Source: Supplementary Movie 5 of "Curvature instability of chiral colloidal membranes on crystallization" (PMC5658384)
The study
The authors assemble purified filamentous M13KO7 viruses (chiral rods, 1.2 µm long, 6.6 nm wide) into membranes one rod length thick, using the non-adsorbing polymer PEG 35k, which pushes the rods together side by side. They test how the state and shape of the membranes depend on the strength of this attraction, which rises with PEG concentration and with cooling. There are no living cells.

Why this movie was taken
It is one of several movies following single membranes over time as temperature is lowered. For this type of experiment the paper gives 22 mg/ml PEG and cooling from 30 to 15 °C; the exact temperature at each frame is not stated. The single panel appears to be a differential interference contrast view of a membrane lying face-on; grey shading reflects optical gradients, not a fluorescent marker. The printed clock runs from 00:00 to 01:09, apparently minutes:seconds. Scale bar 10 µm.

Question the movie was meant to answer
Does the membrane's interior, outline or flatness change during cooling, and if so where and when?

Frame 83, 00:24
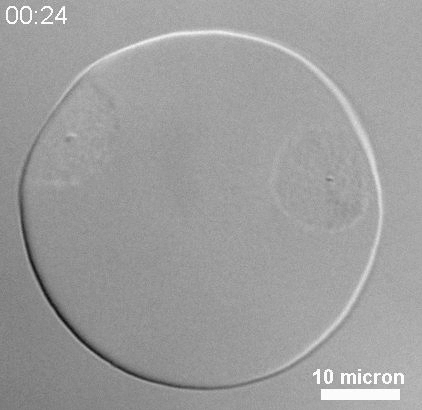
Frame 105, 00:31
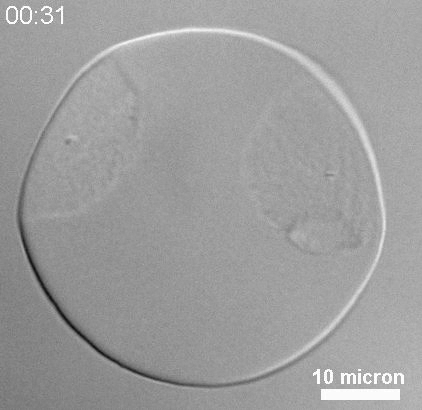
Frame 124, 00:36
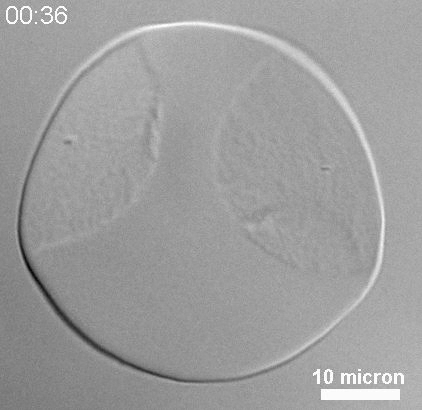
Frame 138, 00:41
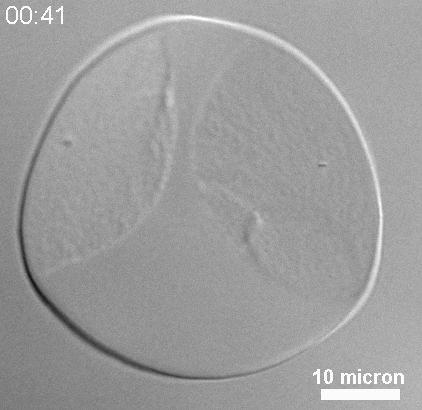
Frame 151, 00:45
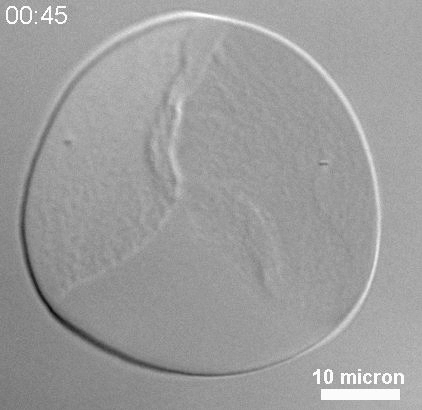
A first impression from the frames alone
The line joining the two seeds turns by roughly 5 degrees during growth and stops when the domains touch. Seen: the seed in the partner domain shifts about 3 µm sideways, perpendicular to the line between the seeds, while the edge-bound domain's seed barely moves. By eye from the sheets, the seed line turns from about 10 to 4 degrees, counterclockwise as displayed. Most of this falls between about 00:23 and 00:41, and little follows contact at about 00:42. The notes report only the smaller approach of the seeds along their line. Stage drift cannot change the orientation of the seed line. Inference: either the whole sheet rotates, or the two solid domains shear past each other through the fluid until contact locks them. Because the rods are chiral, expulsion or redistribution of twist during conversion could supply a torque. Asymmetric growth against the rim, or flow in the chamber, could also do it.

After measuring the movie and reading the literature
Virus membrane turns six degrees while it freezes
While two solid patches grow in one floating sheet of virus rods, the line between their seed specks turns by about six degrees, probably because most of the sheet turns; what drives the turn was not tested, and a nearly non-chiral sheet turned as far the other way.

What drives the turn could not be tested: no movie has free tracers in the surrounding fluid, and only six membranes could be compared. The count is 2 of 5 chiral membranes turning counterclockwise, three without a coherent turn, and one nearly achiral membrane turning the other way.

In Movie 5 the membrane freezes from two specks. The line joining them is steady at 10.05 ± 0.17° for 65 frames, then turns counterclockwise to 3.88 ± 0.05°. The turn starts at about frame 70, while both domains grow, and 85% is done at contact. It slows before contact and gains another 0.9° afterwards. The first reader's turn is real; its stop at contact is only approximate, and in Movie 7 most of the turn comes after neighbouring domains touch.

One seed seems to move and the other to stand still, but the outline also moves up the image. About its centre both seeds turn 5.7-6.5°. Texture in the left domain turns 6.6°; late frames give a null of 0.2°. This favours a turn of most of the sheet. Three results speak against a fully rigid turn: the right-domain texture turns 5.5° and returns to 3.5°, it moves less than its seed, and one of two fluid-rim marks does not follow.

One of five other movies repeats the turn. In Movie 7, measured against two outside particles, seed lines turn 5.1-5.5°, though all six seed pairs range from 3.1° to 6.3°. Movie 6 pairs disagree in sign. In the single-nucleus Movies 2 and 4, rim marks scatter by several degrees.

Movie 10 weakens any special role for chirality or growth. Its nearly achiral membrane turns 6.4° clockwise: a little before nucleation, and about half after crystallization is stated to be complete. Flow or uneven drag on a floating disc would suffice. The two same-sense chiral cases could be chance, and it is unknown whether any movie is mirrored.

The source text, supplement text and legends read, and Fig. 4 as viewed, do not report turning; Figs 1-3 were not viewed. The nearest other paper opened describes heat-driven rotation of chiral droplets, a different system. What remains new is a small, measured, unreported motion. Whether freezing causes it needs many membranes, free tracers and rods of both hands.

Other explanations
1) Chamber or thermal flow as the sole driver, including pivoting near the left seed (about 35%; this is a cause, so it overlaps with the whole-sheet turn). For: left seed nearly still vertically while centre moves 16.5 px and right seed 29 px, as for a pivot; Movie 10 turns before, during and after crystallization while drifting. Against: in Movie 5 the angle is steady for 65 frames, and in Movie 7 for about 60-100 frames, and turns only during growth; the left seed moved sideways with the sheet early. Free tracers would be needed; none exist here.
2) Two solid domains sliding past each other without turning (about 15%). For: lagging right-domain texture, one rim mark unmoved. Against: both textures turn counterclockwise while the line turns.
3) Torque set by rod chirality (about 5%). For: 2 of 5 chiral membranes turn counterclockwise and the one nearly achiral membrane clockwise. Against: 3 of 5 chiral membranes show no consistent turn; the nearly achiral one turns as far; mirroring between movies is unknown.
4) Camera rotation, tracking error or tilt in projection (about 3%). Seed crops are good; outside beads exclude camera rotation only in Movie 7.

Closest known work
PMC5658384 (source, opened): same membranes; growth, ridges, buckling and flat nearly achiral membranes; no rotation in the parts read.
PMC11365937 (opened in passages) is the nearest other paper opened: a chiral liquid-crystal droplet under a temperature gradient shows Lehmann rotation, with Marangoni convection as the proposed driver, prominent in the transient state. Same: chiral liquid crystal, rotation during structure formation. Different: director rotation under an imposed gradient, not a few-degree turn of a solidifying monolayer.
PMC5789817 (not opened, abstract): heat-driven rotation of cholesteric droplets.
PMC11043355 (not opened, abstract): 2D crystals grown in fluid vesicle membranes; no rotation in the abstract opening.
Left as new: the measured few-degree turn of individual crystallizing colloidal membranes. Only five searches were run, over openly licensed titles and abstracts.

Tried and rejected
Automatic seed tracks in Movies 6 and 7 jumped to walls or other features (also two of the four Movie 7 seeds), so the multi-seed rotation fits of a check are discarded. Seeds were re-measured from eye-chosen starting points; Movie 7 midL and Movie 6 right remain weak. Movie 6 pairs end at -0.1°, +1.7°, -1.7° and -1.7°, with excursions from -5.4° to +4.5°: no usable turn. Patch displacements were smaller than seed displacement, probably from fixed image pattern, and were replaced by pattern-subtracted fits, which still lag the right seed. Movie 4 rim marks reach a median 2.6° counterclockwise during growth (IQR 0.2-4.5°) and return to near 0; Movie 2 marks drift to a median of about 2.5° clockwise with an IQR reaching several degrees. Outline deformation shifts the fitted centre, so only 'no coherent turn' is claimed for these. Tests not possible here: free tracers outside the sheet, many membranes, both hands of rod.

